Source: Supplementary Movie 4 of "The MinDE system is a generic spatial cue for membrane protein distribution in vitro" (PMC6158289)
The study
The authors purify the E. coli proteins MinD (an ATPase that binds membrane when it holds ATP) and MinE (which stimulates MinD's ATPase and its release), put them on flat, glass-supported lipid bilayers, and ask how they affect other, unrelated membrane-attached molecules. There are no cells in the film.

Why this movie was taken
It tests a protein that cannot readily leave the membrane. Streptavidin is anchored by binding two to three biotinylated lipids, so it stays attached but can diffuse sideways; it stands in for a mobile transmembrane protein. The same field is shown twice: left, EGFP-MinD (green; MinD is doped with 30% of the labelled form); right, Alexa647-streptavidin (shown in cyan). Brighter means more labelled protein at the membrane. MinD and MinE are at 1 µM each; ATP is added at 0 s. Confocal microscopy at 23 °C, frames roughly 5 to 6 s apart; the printed clock runs from 0 to 2329 s (about 39 min). Scale bars 50 µm.

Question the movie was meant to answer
After ATP is added, how are MinD and the anchored streptavidin each distributed on the membrane over time, and is there any relation between the two?

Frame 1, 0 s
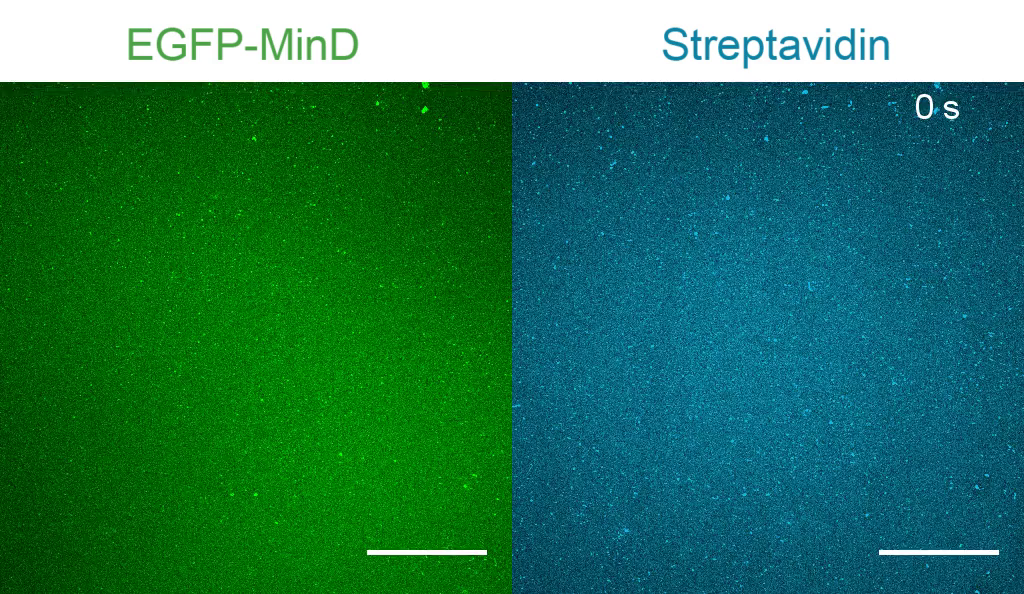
MinD and MinE form a self-organising reaction that needs only a membrane and ATP. From other work, ATP-bound MinD dimerises, inserts its amphipathic helices into the bilayer and recruits more MinD. It also recruits MinE, which triggers ATP hydrolysis and sends MinD back into solution, where it must exchange ADP for ATP before rebinding. Self-reinforcing attachment, delayed release and fast diffusion in solution together produce travelling waves or standing patterns. In the cell, the equivalent pole-to-pole oscillation keeps the division site at the middle.

Streptavidin has no known part in this cycle. Held by two or three biotinylated lipids, it can slide sideways but hardly leave, so any change in its local density over minutes should mainly reflect lateral movement. The experiment asks whether MinD's cycling can move such a bystander.

At this moment neither protein has fronts or patches. EGFP-MinD already gives a substantial grainy signal across the field. It may be an even carpet of ATP-loaded MinD on the membrane, dissolved MinD just above it, or both; one frame cannot tell. Streptavidin covers the membrane evenly, apart from small specks that are probably aggregates or adhering vesicles. Its centre-to-edge shading probably comes from illumination. MinD is different: its signal is clearly stronger toward one side of the field, so part of that gradient is probably real.

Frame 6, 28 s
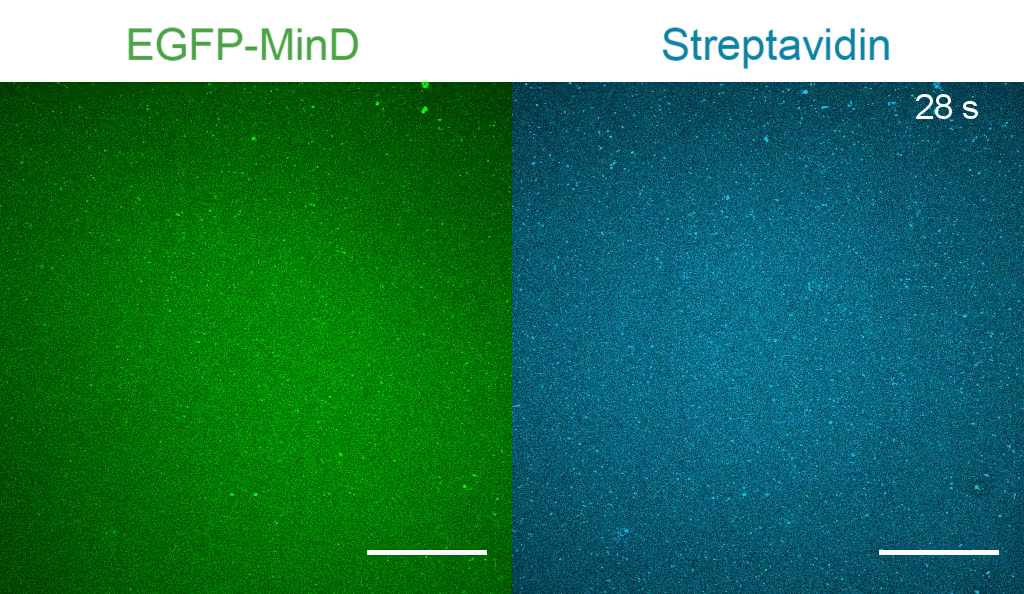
MinD has not yet organised into a pattern in the first half-minute after ATP addition. Its signal stays diffuse, with no fronts or patches, but its broad distribution evens out: the initial bias toward one side fades as the darker opposite side brightens by roughly a tenth, leaving a more symmetric, centre-weighted glow. The average rises by only about 5% in the first 17 s and then levels. Streptavidin's shading hardly changes, so illumination does not account for the shift. MinD was probably unevenly distributed, in solution or on the membrane, when ATP was mixed in, and is now being levelled by fluid mixing, diffusion and some further membrane binding; these frames cannot separate them.

Streptavidin remains even and its specks stay in place, as expected while MinD has formed no dense zones that could affect it. This gives a useful baseline: adding ATP and stirring the solution do not by themselves visibly pattern the anchored protein.

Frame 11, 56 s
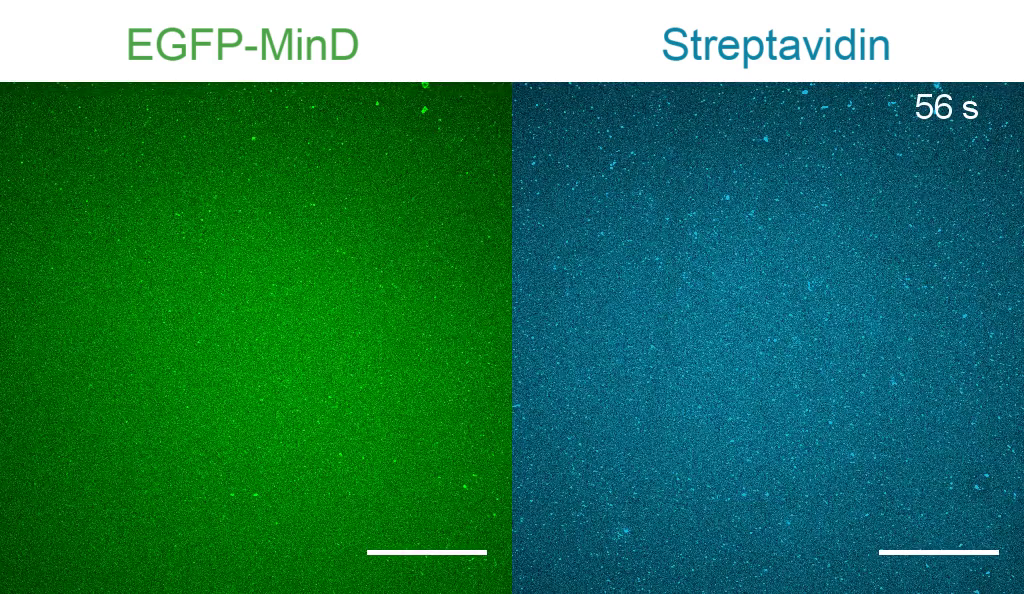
Neither protein visibly reorganises over this interval: nearly a minute after ATP addition, MinD remains diffuse, with no fronts, patches or sustained overall brightening. The earlier levelling has largely run its course, and MinD's remaining centre-weighted glow now resembles streptavidin's, which fits mixing being nearly complete and illumination accounting for most of the remaining shading.

A steady signal does not mean an idle reaction. If most of this MinD is already on the membrane, it forms a uniform carpet in which attachment and release balance everywhere while unlabelled MinE may be accumulating. If most is still dissolved, the carpet has yet to form. The even glow fits either. In general, such a uniform state can break up once a small local excess of MinD or MinE is amplified; these frames do not yet show that.

Streptavidin stays even and its specks hold their places, so the baseline now extends to about a minute: without density differences in MinD, the anchored protein shows no patterning.

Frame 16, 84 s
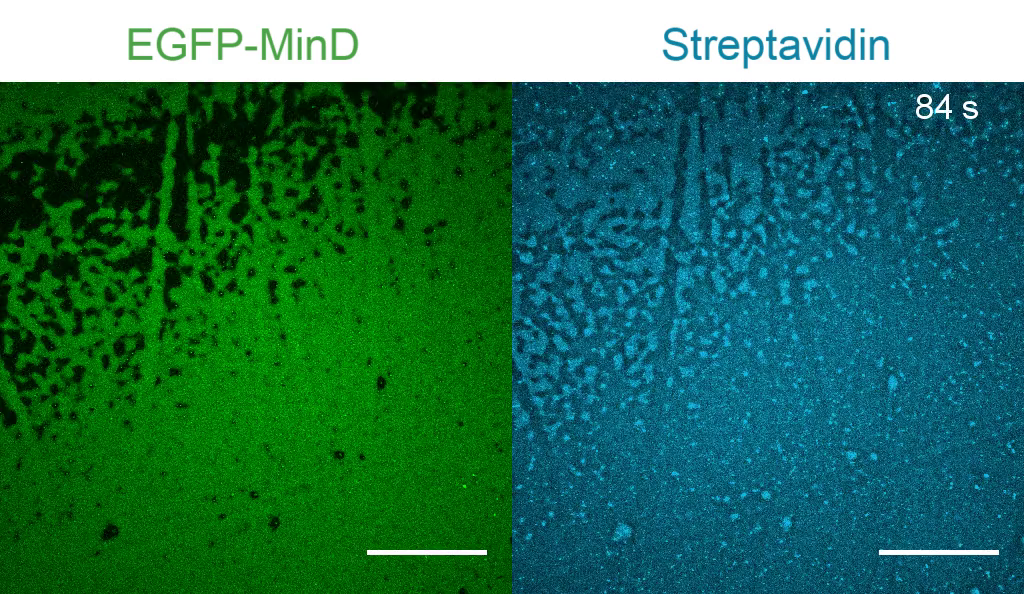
MinD breaks its symmetry by leaving the membrane: holes first open faintly at 67 s, then multiply, widen and merge into a labyrinth by 84 s, spreading from one side of the field. Inside the clearest holes the signal falls to about a fifth of its former level, so most of the earlier diffuse signal was MinD on the membrane, not dissolved protein. Unlabelled MinE has probably built up on this MinD carpet until hydrolysis outruns rebinding locally. About a quarter of the early small holes centre on specks, some ten times the chance rate, so adhering particles or membrane defects probably seed release. Straight tracks also appear, as strips of retained MinD flanked by cleared lanes.

Streptavidin takes on the inverse pattern almost at once: it is about 15% denser in the MinD holes and slightly thinner beneath the remaining MinD. Bleed-through would give matching patterns, not opposite ones. Because streptavidin stays anchored, it has probably slid the few micrometres into the cleared membrane, perhaps crowded out by MinD. Its contrast is much weaker than MinD's, so this is partial redistribution, not complete exclusion.

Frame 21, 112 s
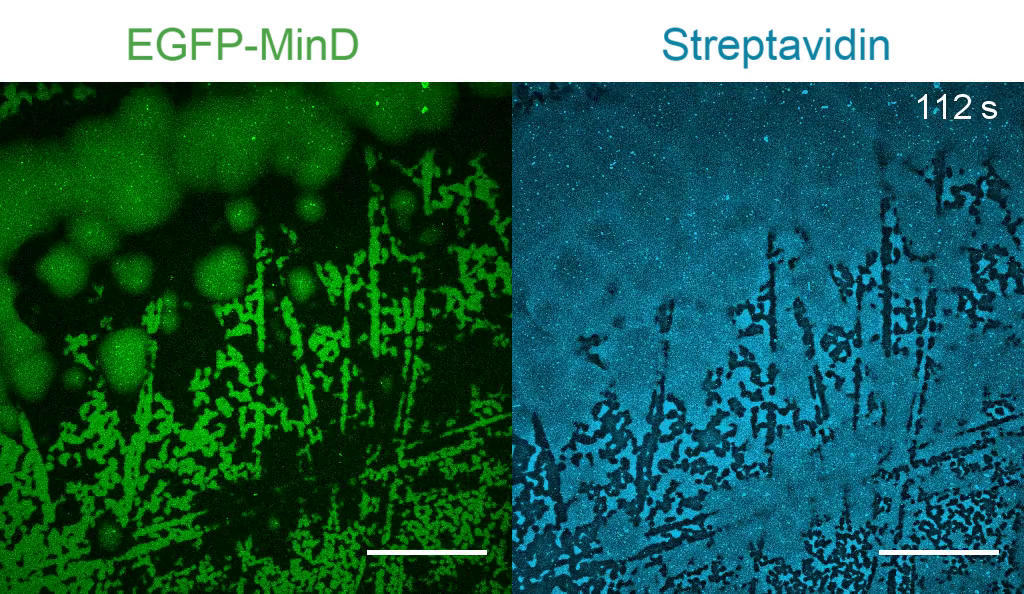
MinD has now gone through release and begun rebinding. Release sweeps across the rest of the field, breaking the carpet into shrinking, sharp-edged remnants, probably because MinE-stimulated hydrolysis outpaces rebinding. From about 101 s, MinD re-forms in the long-cleared region as dim, soft-edged patches that expand and merge, with separate discs appearing ahead of the main zone. Returning ATP-bound MinD probably seeds these sites and recruits more MinD, while MinE is still sparse there. MinD persists longest along straight lines, which probably mark membrane irregularities that favour its retention.

Streptavidin evens out where MinD has gone, showing that its redistribution is reversible. Beneath the bright remnants its depletion deepens, to about three-quarters of its starting level, consistent with continued lateral escape and perhaps denser Min protein there. Beneath the young patches it dips only faintly, suggesting that exclusion grows with Min density or needs more time.

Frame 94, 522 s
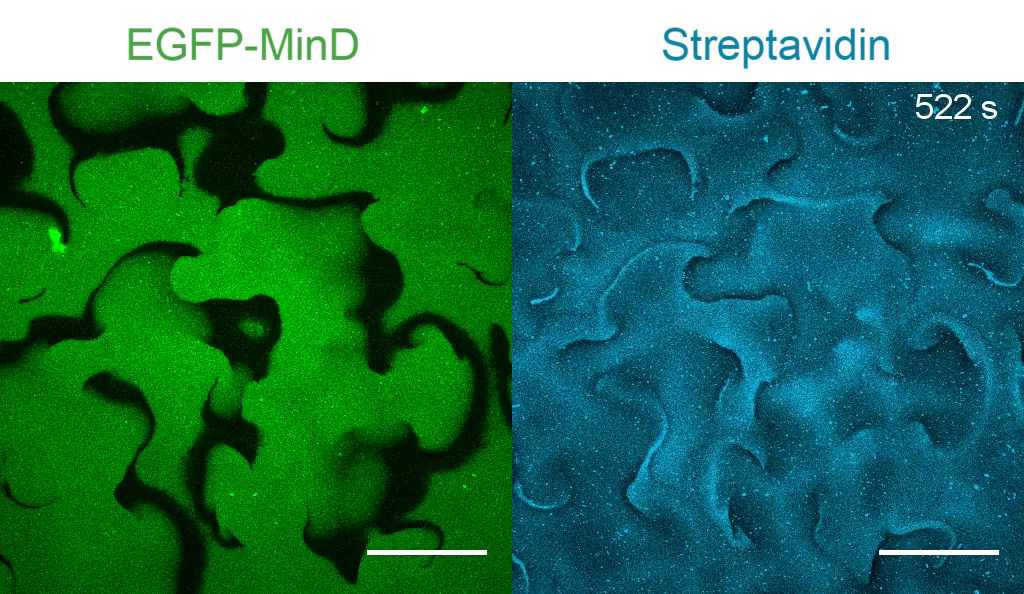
MinD has passed from near-synchronous swings into travelling waves. After the first clearing, discs of rebinding MinD spread and merged until it covered about 97% of the membrane near 180 s. A second release cut this to about 65% near 265 s, tending to start where MinD had returned first; the swings then damped as neighbouring regions fell out of step. Now about 80% is covered at any time, broken by curved gaps that open, move and refill roughly every two minutes. MinD leaves at a gap's sharp edge and rebinds at its soft edge. Earlier measurements and models place a sharp MinE peak at such trailing edges (PMC3854456); here it is unlabelled.

Streptavidin shows the first sign of net transport early. Near 180 s, under almost unbroken MinD, it was about 7% below average where each disc began and about 9% above it where discs met last, so the spreading fronts had probably pushed it outward. In the waves it thins just before MinD leaves, peaks about 10 s after, and falls as MinD returns. Its excess is strong in narrow slits and weak in wide gaps. Broad poor and rich regions now outlast single cycles, so repeated pushes may be adding up faster than diffusion erases them.

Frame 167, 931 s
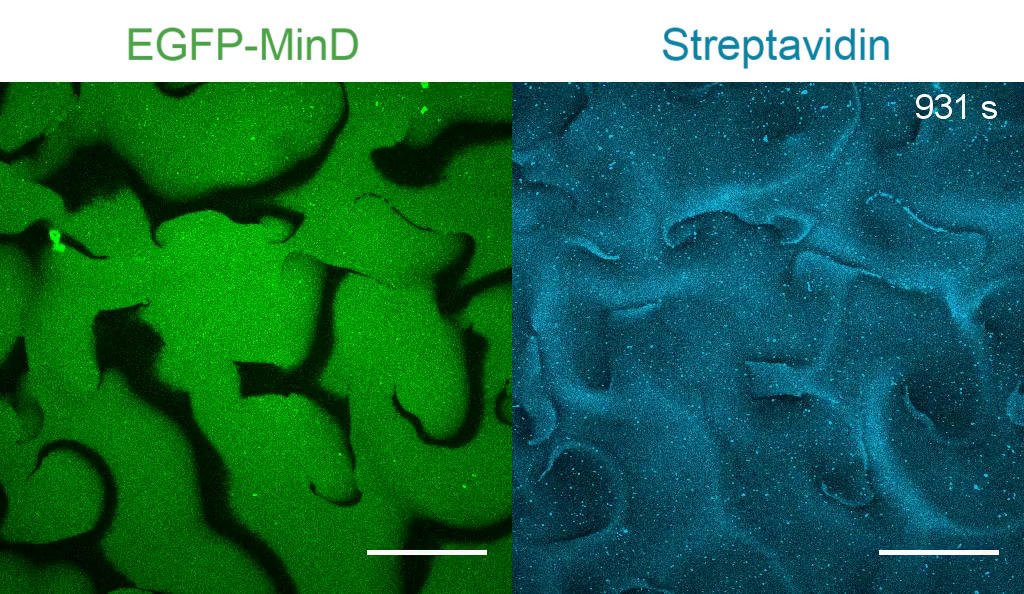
MinD waves are now long-lived and partly anchored around fixed organising centres, still powered by ATP turnover. At two curled wave ends, gaps keep re-forming in nearly the same place and travel outward, with a similar arrangement returning after about 110 to 118 s, slightly sooner than the roughly 125 s of the earlier waves. Between these centres the pattern is less regular: detachment zones merge, their last MinD island dissolves, and new soft-edged patches refill the hole within about 30 s.

Streptavidin now forms longer, more coherent ridges, with poor zones lying inside the curls, the deepest about 40% below the typical level. A thin band of it moves with some gaps, but the broad ridges and poor zones persist throughout the cycle, even under full MinD cover. Averaged over a cycle, it is poorest where waves diverge and richest where they converge. This strengthens the idea that each outward wave pushes streptavidin a little, and that the pushes add up faster than diffusion erases them. Much of the layout has changed since 522 s, so the zones probably follow the wave centres rather than fixed membrane defects.

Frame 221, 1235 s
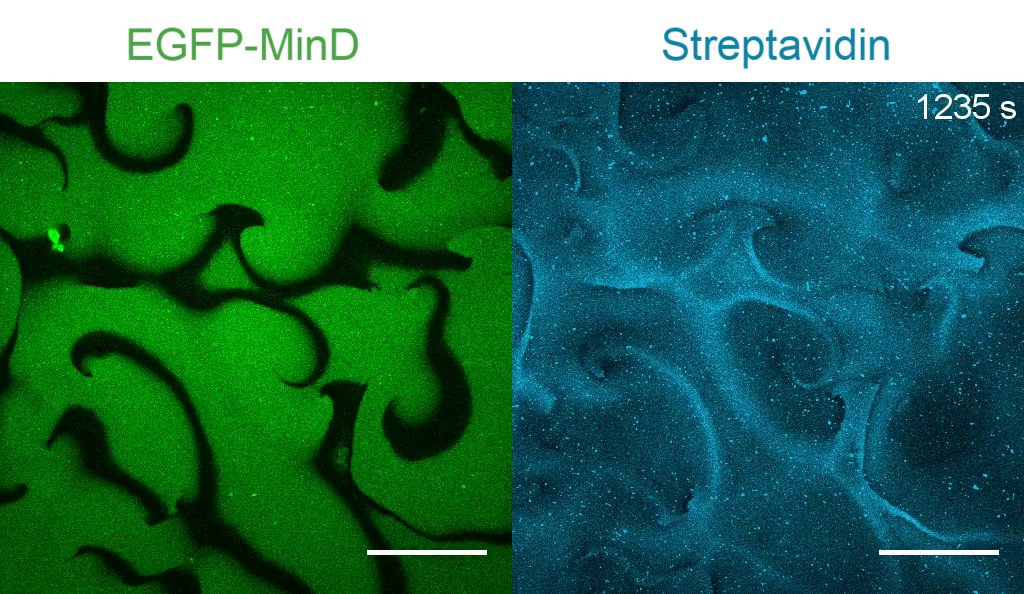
MinD has become more regularly organised, with several rotating spiral waves now dominating the membrane. The gap around the central spiral makes a full clockwise turn between 1122 and 1235 s, restoring almost the same layout and confirming a cycle near 110 s. Gaps spreading from this spiral and from the region above it approach each other, isolate a shrinking MinD island and merge before MinD rebinds.

Streptavidin has resolved into deeper, wider poor basins bounded by a connected network of ridges. A small poor patch near the centre of the field has shifted by some 15 to 20 µm and grown more than fourfold in area, and now lies within the loop traced by the central spiral; an older basin beside the right-hand spiral has about doubled and deepened to half the typical level. A broad ridge lies where the opposing waves meet. Both signals dim and tilt across the field in this stretch, probably a focus or illumination change, but the basins remain after allowing for it. The layout persists through the cycle, supporting net outward transport from spiral centres and accumulation at collision zones. MinD still covers the poor basins normally, so bilayer loss is an unlikely explanation. What drives the push, perhaps crowding by moving Min protein gradients, remains unresolved here.

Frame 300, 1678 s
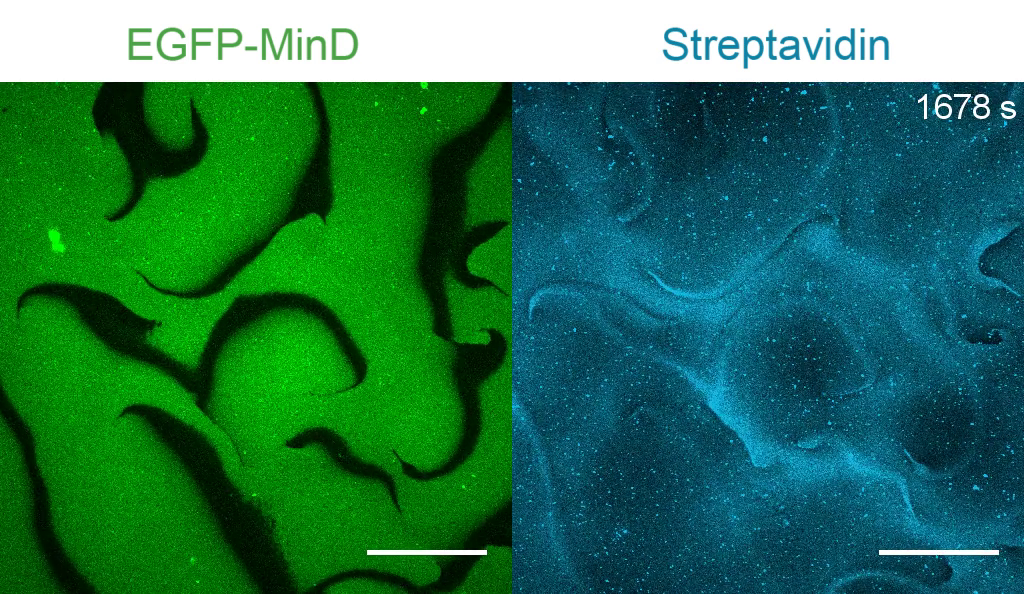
MinD's spiral waves keep turning at nearly the same pace, showing that the ATP-driven cycle is still well supplied. The central spiral makes another clockwise turn between 1566 and 1678 s, again about 110 s. Where opposing waves meet above it, a MinD island shrinks from 1599 s and is gone by 1627 s, and rebinding then closes the gap by about 1644 s. Beside the spiral's inner arm, over the central basin, MinD does not retreat as a clean edge: a whole patch breaks into speckled remnants that clear within about 20 s, probably because the local MinD-MinE ratio there reaches the release point almost everywhere at once.

Streptavidin has reorganised around the spirals. The central poor basin is rounder and stays put throughout the turn, a deep basin has appeared at the upper spiral, and the right-hand basin has contracted by about a third. The old upper ridge has weakened and narrowed, while the ridge separating the central spiral from waves advancing from the lower left has strengthened. This supports net outward transport and accumulation at collision zones. The layout is nearly steady within one turn but is slowly remodelled over several, so the ridges probably reflect a balance between wave-driven transport and diffusion.

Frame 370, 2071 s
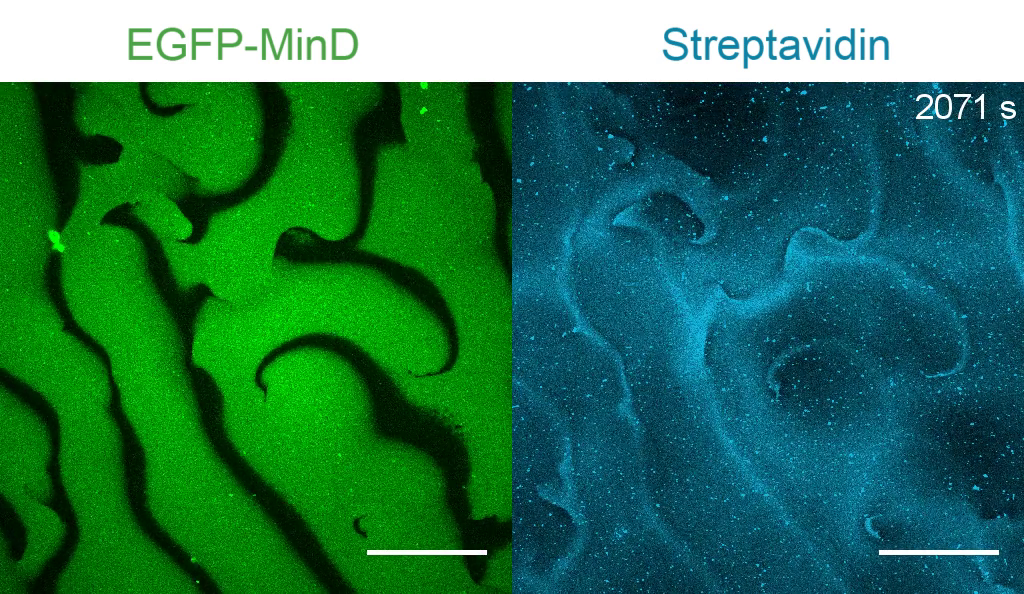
The ATP-driven Min cycle keeps its pace of just under 110 s, but its wave fronts have rearranged, and the anchored streptavidin has followed. Nearly parallel MinD gaps now travel from the left toward the central spiral. One of them merges with the spiral's gap at about 1970 to 1976 s. By about 1998 s they have separated: the older arc moves outward and the incoming segment becomes the new inner arm.

Streptavidin keeps a poor basin at the central core throughout this turn, and since 1678 s that basin has nearly doubled in area, while the upper basin has deepened to about 40% of the typical level and the right-hand one has drifted outward by roughly 10 µm. The strong ridge below the centre has faded into a broad haze, probably because waves now pass through there instead of colliding. A ridge persists at the upper left of the core, where three wave systems meet. Ridges therefore seem to need continued opposing waves to withstand diffusion.

Fast exclusion also continues: streptavidin thins sharply beneath a small MinD lobe at upper left, and thin bands of it follow the travelling gaps.

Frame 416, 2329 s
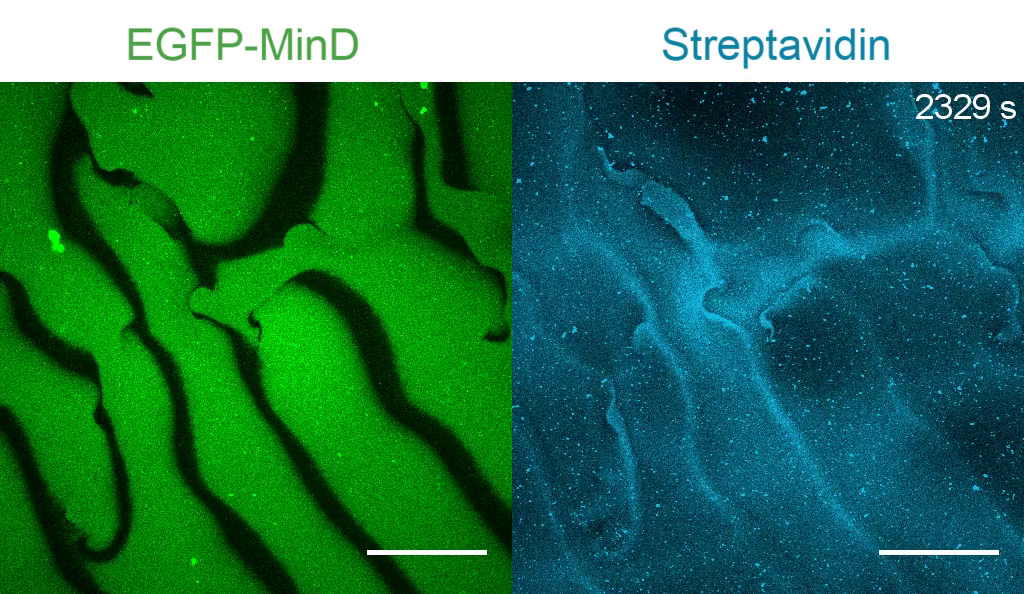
The Min cycle still turns over in just under 110 s at the end of the film, so ATP has not visibly become limiting. The layout at 2217 s largely returns by 2329 s. Near the central core, an incoming MinD gap is already joined to the spiral's gap at 2217 s. A hooked gap from the upper spiral closes in on this junction, and the thin MinD strip between them dissolves at about 2245 to 2251 s. By 2256 s the lower stretch has broken free as the new inner arm, while the outer arc stays fused with the upper gap until MinD rebinds there by about 2284 s; the handover resembles the earlier exchange, with the upper wave now taking part. The upper centre sends out a broad, ragged release front.

Streptavidin keeps a larger upper basin and a central one, with a ridge network between them that is richest where three wave systems meet, and the right-hand basin also persists. The upper basin stays poor even while the broad gap crosses it, so local MinD cover or optical masking cannot explain the depletion. Thin streptavidin bands still track narrow gaps, showing fast, reversible exclusion superimposed on slow net transport. Together they support directional pushing of an anchored bystander by MinDE waves; the molecular force remains unresolved.

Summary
MinD and MinE turn ATP energy into repeated membrane binding and release. In other work, bound MinD recruits more MinD, and MinE triggers hydrolysis and release. Here a nearly uniform MinD carpet, mostly membrane-bound, lasted about a minute. It opened holes from 67 s, formed a labyrinth by 84 s and began to rebind at about 101 s. MinD then refilled about 97% of the membrane near 180 s and released again, to about 65% near 265 s, before these swings damped into travelling gaps in a roughly 80% covered membrane. Organising centres stood out by 931 s and rotating spirals by 1235 s. The cycle shortened slightly, from about 125 s to just under 110 s, and ran to the end, so ATP did not visibly run short.

Anchored streptavidin responded on two timescales. Within seconds it thinned beneath MinD and collected in new gaps, reversibly. More slowly it built broad poor basins and rich ridges. These were foreshadowed near 180 s, when it was poor where the first MinD discs began and rich where they met; they were clear by about 930 s and stronger by 1235 s. Basins lay where waves spread outward and ridges where they met. The ridges faded or moved as the waves rearranged, which fits wave-driven transport opposed by diffusion.

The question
MinD forms waves and spirals, and streptavidin is redistributed in relation to them, so the movie answers the descriptive question clearly. Locally the two are opposed: at 84 s streptavidin is rich in MinD holes, and in the later waves it peaks about 10 s after MinD leaves. Over longer times it instead reflects wave history: cycle-averaged streptavidin is about 10 to 30% below the field where waves diverge and 15 to 30% above it where they converge. At 1678 s the central basin stays poor throughout a turn, whether MinD is bound or absent. Enrichment beside depletion argues against bleaching alone.

The cause is only partly answered. Timing strongly implicates MinDE, but this movie has no ATP-free or MinE-free control, no labelled MinE and no force measurement. A companion film helps: when vanadate strips MinD off, a poor streptavidin core refills from about 55% of the surrounding level to nearly even in about six and a half minutes, so active cycling is needed to hold the basins. A later paper also describes net transport of membrane-anchored cargo by travelling Min waves (PMC8155659). Crowding by moving Min gradients remains a guess.

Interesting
1. Bright streptavidin specks stay scattered inside the depleted basins (1678 and 2329 s), and essentially all those present at the start are still in place late on. The waves may move only freely diffusing streptavidin, while aggregates or stuck vesicles stay put. Confident about the persistence, less about the cause. Photobleaching recovery and single-particle tracking on and off specks would test mobility.

2. About a quarter of the first small MinD holes centred on specks, roughly ten times chance, and MinD lingered along straight lines, whereas later waves largely ignored these features. Membrane irregularities may seed or delay the first release but lose influence once waves sustain themselves. Fairly confident about the early link; deliberately scratched or patterned bilayers, with labelled MinE, would test the cause.

3. The period changes by only about 15% while wave geometry changes greatly: along the kymograph line early gaps shift direction, but from about 1400 s they travel mostly one way. Local reaction kinetics may set the period while a few spirals take over the direction, and faster centres may win. Confident about the timing, tentative about the cause. Varying MinE concentration and mapping phase over the whole field would test it; omitting streptavidin would show whether its ridges feed back on the waves.

